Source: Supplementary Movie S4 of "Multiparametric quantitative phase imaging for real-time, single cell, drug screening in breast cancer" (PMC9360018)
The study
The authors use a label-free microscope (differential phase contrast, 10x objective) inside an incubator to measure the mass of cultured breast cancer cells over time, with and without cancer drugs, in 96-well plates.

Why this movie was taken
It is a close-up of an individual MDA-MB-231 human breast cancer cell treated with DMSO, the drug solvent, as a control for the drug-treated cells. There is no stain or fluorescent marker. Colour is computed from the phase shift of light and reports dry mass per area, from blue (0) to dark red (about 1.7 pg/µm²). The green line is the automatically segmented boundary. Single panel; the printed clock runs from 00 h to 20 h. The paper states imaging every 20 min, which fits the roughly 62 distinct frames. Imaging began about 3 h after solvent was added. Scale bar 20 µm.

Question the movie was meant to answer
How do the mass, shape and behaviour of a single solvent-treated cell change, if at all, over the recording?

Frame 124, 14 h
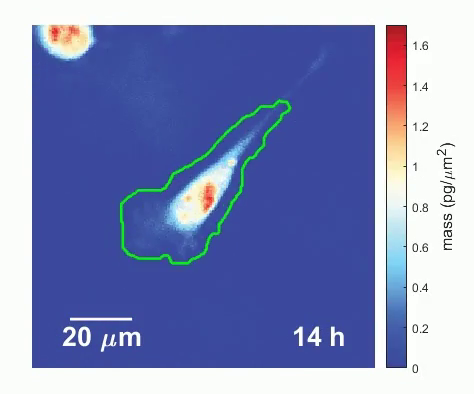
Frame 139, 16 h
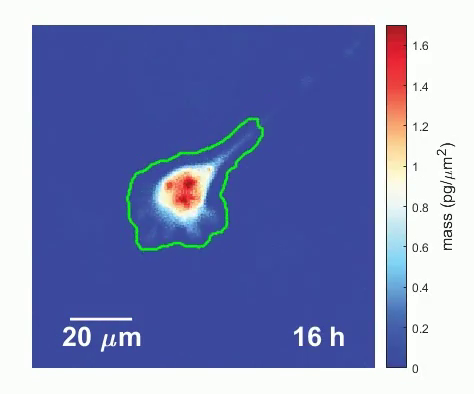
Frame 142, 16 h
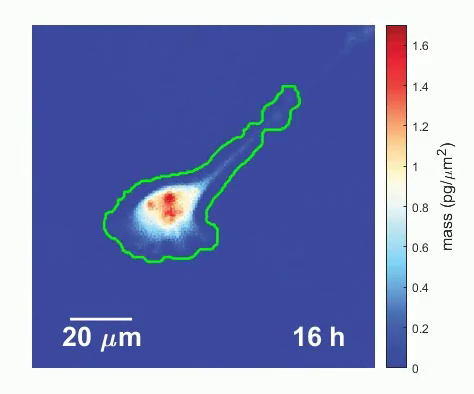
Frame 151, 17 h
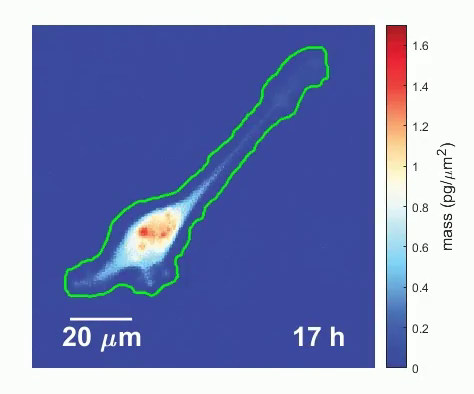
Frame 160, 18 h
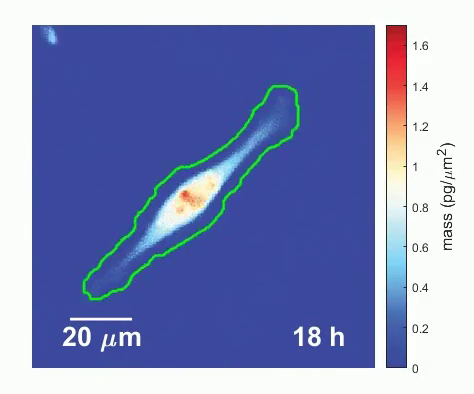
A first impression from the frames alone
A remote adhesion at the end of a near-invisible thread stays fixed, becomes a fan again, and the body returns to it. Seen: the body crawls away until the stalk is too thin for the segmentation to include it, while a faint patch keeps marking the old end. From about 16 to 18 h that end shows a spread fan, the strand thickens, and the body travels back along it. Established: adherent tails usually either release or break, and tension and microtubules can both influence polarity. Inference: the thread may have stayed a working connection, so that a dormant rear pad was turned back into a front. The order of fan re-growth, strand thickening and body return would show whether the anchor leads the reversal or only resists it. With one cell and 20 min steps, cause cannot be assigned.

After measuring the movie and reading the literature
Crawling cancer cell returns along its own tail
One breast cancer cell crawled nearly 90 µm from the tip of its tail, apparently still joined to it by an almost invisible thread, then returned along that line to the tip, where it rounded up and divided; whether the tip caused the return is unknown.

The full sequence described here is 1 event in 1 cell. No test of cause could be run: reversals toward anchored and unanchored sides were not compared, and the thread cannot be cut in a recording.

A crawling cell usually lets go of its tail or snaps it. This solvent-treated MDA-MB-231 cell apparently did neither for about three hours, during which the pad at the tail tip lay outside the segmented outline, and then it went back.

The movie's crop follows the body, so I located the same cell in whole-field Movie S1 and put every frame in fixed coordinates, with stationary debris moving under 1 µm. The old tip keeps its place to within several µm while the body goes from 51 to 88 µm away between frames 118 and 142. The tip was continuous with the tail until frame 121, so debris or another cell is unlikely. The outline jumps at 124 and 151 are segmentation.

Was the thread intact? In 9 of 9 gap images, signal lies on the line from stalk to pad at 38-100% of positions, against 0-5% off the line. Images 139 and 145 are weakest, and S1 shows no thread at 136-148, so a break and regrowth along the old path remains possible.

On order: at 142 the pad is larger and the stalk longer, with the body still at its farthest point. The body starts back at 145, and at 151 stalk and pad share one outline. The fastest return of the elongated body is at 154; the thick strand and largest fan are seen at 154-157. The first reader's description therefore holds, but most fan growth follows the start of the return, and the early pad signal is close to detection. Whether the anchor leads is undecided.

The first reader did not report the ending: between 160 and 163 the cell retracts onto the pad site, rounds and divides. Ordinary mitotic retraction towards the better-held end would explain that last step (inference).

Generality is weak. One other S1 cell has a tip that separates and rejoins from 17 to 20 h, vanishes at 20.3 h and fans again nearby at 21.3 h, but its tip shifts and neighbours touch it. One clear patch elsewhere was not revisited in the frames viewed. Two drug-treated single-cell movies show nothing comparable in sampled frames.

The source paper's Fig. 1f shows this cell with its stalk, and the parts read discuss only growth. The nearest known result is rear-to-front reversal of this cell line on microlanes; return along a cell's own footprint is also published. What remains is a single clear example of a far tail pad kept on a faint thread and returned to.

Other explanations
(a) The thread broke and a new process grew back over the old fragment or footprint, then met the pad. For: S1 shows an empty gap at 136-148; line signal is patchy at 139 and 145; footprint-guided return is known (PMC8257581). Against: on-line signal in 9 of 9 gap images and a bead on the line at 139. About 0.25. A break shorter than 20 min would be invisible.

(b) Pad is debris or another cell. Against: continuous with the tail to frame 121, kept its place, reincorporated. Under 0.05.

(c) Drift or crop artefact. Against: registration and stationary debris. Under 0.02. The abrupt outline changes at 124 and 151 are segmentation dropping and regaining the faint stalk.

(d) Spontaneous back-and-forth movement with the anchor incidental. For: this cell line reverses repeatedly on lanes (PMC7153896); another elongated S1 cell moves back and forth. About 0.5, and compatible with the explanation above.

(e) Premitotic retraction. Fits the 160-to-163 jump, but the cell had already come back 46 µm in 2 h while elongated. Partial at most.

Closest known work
NEAREST: PMC7153896 (opened at passages). MDA-MB-231 cells on short microlanes stall, re-expand and form a new lamellipodium at the free, formerly rear, end. Same: cell line and rear-to-front reversal. Differs: patterned lanes, compact cells, no distant pad on a thread in the passages read. Left as new: one example, without patterned lanes, of a far tail pad kept on a faint thread and returned to.

PMC8257581 (opened at passages): cells repolarize towards areas they have already visited through deposited footprints. Same: return along own path. Differs: footprint rather than retained connection; patterned substrates.

PMC9395190 (opened at passages): in 3D matrix, phase-shifted contraction cycles at the two cell ends drive motion. Differs: no abandoned pad.

PMC7380942 (opened at passages): RhoGTPase waves coordinate front and rear in MDA-MB-231; the rear retracts, with no return in the passages read.

PMC7614879, PMC4910015 (abstracts only): retraction fibres carry interphase shape memory into spindle orientation; they do not describe a premitotic return.

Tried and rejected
Patch census in S1: 178 detached patches formerly under a cell, 103 re-covered within six frames. Dropped, because borders, crowding and debris dominate and there are no matched controls; it also scored this very event as not recovered, since the pad was lost at threshold. Of 5 census candidates inspected, 1 is the second tail tip, 1 is a clear unrevisited patch (its origin as a tail is not certain), and 3 are halo, debris or division remnants.

AGAINST MY READING: S1 shows no thread at 136-148; S1 pad signal collapses at 136-139 and is low at 151; thread signal is patchy at 139 and 145; pad centroid wanders more than debris; S4 crops cut part of the pad at 139-148; second-cell tip is not fixed (about 20 µm shift between 17.0 and 18.3 h) and its body position is contaminated by neighbours. Compression inflates the z-scores in a check, so only on-line versus off-line fractions are used.

